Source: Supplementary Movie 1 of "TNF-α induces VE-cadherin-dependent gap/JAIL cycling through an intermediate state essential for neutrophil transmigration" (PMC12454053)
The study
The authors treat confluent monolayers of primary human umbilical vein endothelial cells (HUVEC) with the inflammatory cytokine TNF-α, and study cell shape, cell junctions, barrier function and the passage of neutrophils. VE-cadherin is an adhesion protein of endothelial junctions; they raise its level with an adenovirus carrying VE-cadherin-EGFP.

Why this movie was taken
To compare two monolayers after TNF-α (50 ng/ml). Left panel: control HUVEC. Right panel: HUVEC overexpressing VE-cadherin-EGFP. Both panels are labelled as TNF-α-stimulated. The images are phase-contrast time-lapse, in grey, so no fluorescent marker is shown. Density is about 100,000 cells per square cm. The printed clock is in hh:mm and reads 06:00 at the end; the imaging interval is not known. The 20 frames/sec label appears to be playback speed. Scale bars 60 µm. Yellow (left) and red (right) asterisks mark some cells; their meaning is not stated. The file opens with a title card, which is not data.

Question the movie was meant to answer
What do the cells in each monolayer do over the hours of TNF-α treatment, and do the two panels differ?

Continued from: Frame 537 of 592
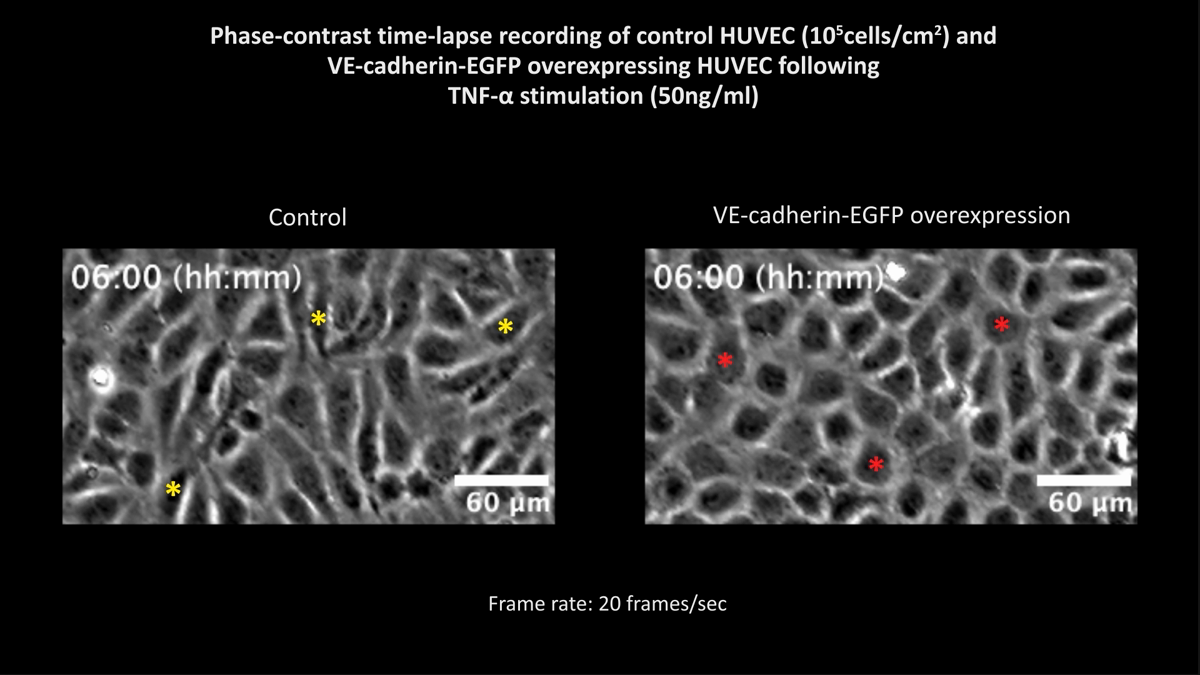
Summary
VE-cadherin joins neighbouring endothelial cells and, through catenins, couples their actin, so adhesion and actomyosin tension jointly set cell shape. Both sheets begin confluent, but about a third of control cells are already longer than twice their width, against about one in seven with extra VE-cadherin. Each softens slightly within five to ten minutes and looks broad and flat by about an hour, perhaps reflecting brief contraction, handling or focus. Each then thickens into dark ovals and polygons, the control at about 01:25 to 02:15 and the VE-cadherin-EGFP sheet at about 02:35 to 03:20.

The paths then separate. Control cells slide past neighbours and narrow most clearly after about 03:00; by 06:00 they form a mosaic of spindles, triangles and compact cells. That pace allows for NF-κB-driven gene expression and Rho-family remodelling, though neither is seen. VE-cadherin-EGFP cells mostly stay rounded and keep their neighbours to 06:00. Extra cadherin probably slows junction release and spreads tension around each cell. No clear gap opens in either sheet, but phase contrast cannot show molecular junction continuity or leakiness.

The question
The movie answers partly. Under TNF-α, control cells elongate and rearrange (frames 221 to 303), whereas VE-cadherin-EGFP cells stay mostly rounded or polygonal and move little (frames 449 to 537). At 06:00 more than four in ten control cells are elongated, against about one in five to one in four with extra cadherin. The panels therefore differ, in the direction the authors claim. Protection is incomplete, because elongated cells increase late in the overexpressing sheet too; suppression and delay cannot be told apart in six hours. Another TNF-α-treated overexpressing sheet, in the paper's neutrophil movie, also contains spindle-shaped cells.

The cause is less clear. There is one field per condition, the starting shapes differed, the control is not shown from 05:35 to 06:00, and no untreated or control-virus sheet is shown. TNF-α, extra cadherin and viral effects cannot be separated here, and barrier function and neutrophil passage are not tested. Earlier HUVEC work with an EGFP control does support a cadherin effect: VE-cadherin-EGFP blocked elongation and slowed migration after scratching or VEGF (PMC5738342).

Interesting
First, both sheets thicken and round up before they diverge, the control about an hour earlier. Both may feel the same contractile signal, with adhesion setting its timing and whether elongation follows. VE-cadherin may also be needed for elongation: its knockdown abolished the elongated shape of TNF-α-treated HUVEC (PMC2845098), so the effect of dose may not be simple. I am fairly sure of the order, unsure of the cause, since focus could add to the halos. Test: traction-force imaging with ROCK inhibition at several cadherin levels.

Second, if the asterisks follow single cells, control cells end roughly 50 to 90 µm from where they began, some in opposite directions, versus about 4 to 8 µm with extra cadherin. Motion estimated across each sheet agrees: a median of about 23 against 7 µm over six hours. The gap is modest in the first two hours and widens later. TNF-α may make the sheet more fluid. I am fairly sure of the difference. Test: track all cells with and without TNF-α, using control virus and a VE-cadherin mutant unable to bind catenins.

Third, a probable dying cell in the overexpressing sheet (from 00:10) shrinks, brightens again until about 04:20, and is reduced to bright seams by about 05:10 as narrow neighbours converge. This suggests extrusion with local closure, so some elongation may be repair. Confidence is low to moderate; debris is possible. Test: a live caspase reporter with labelled actin.

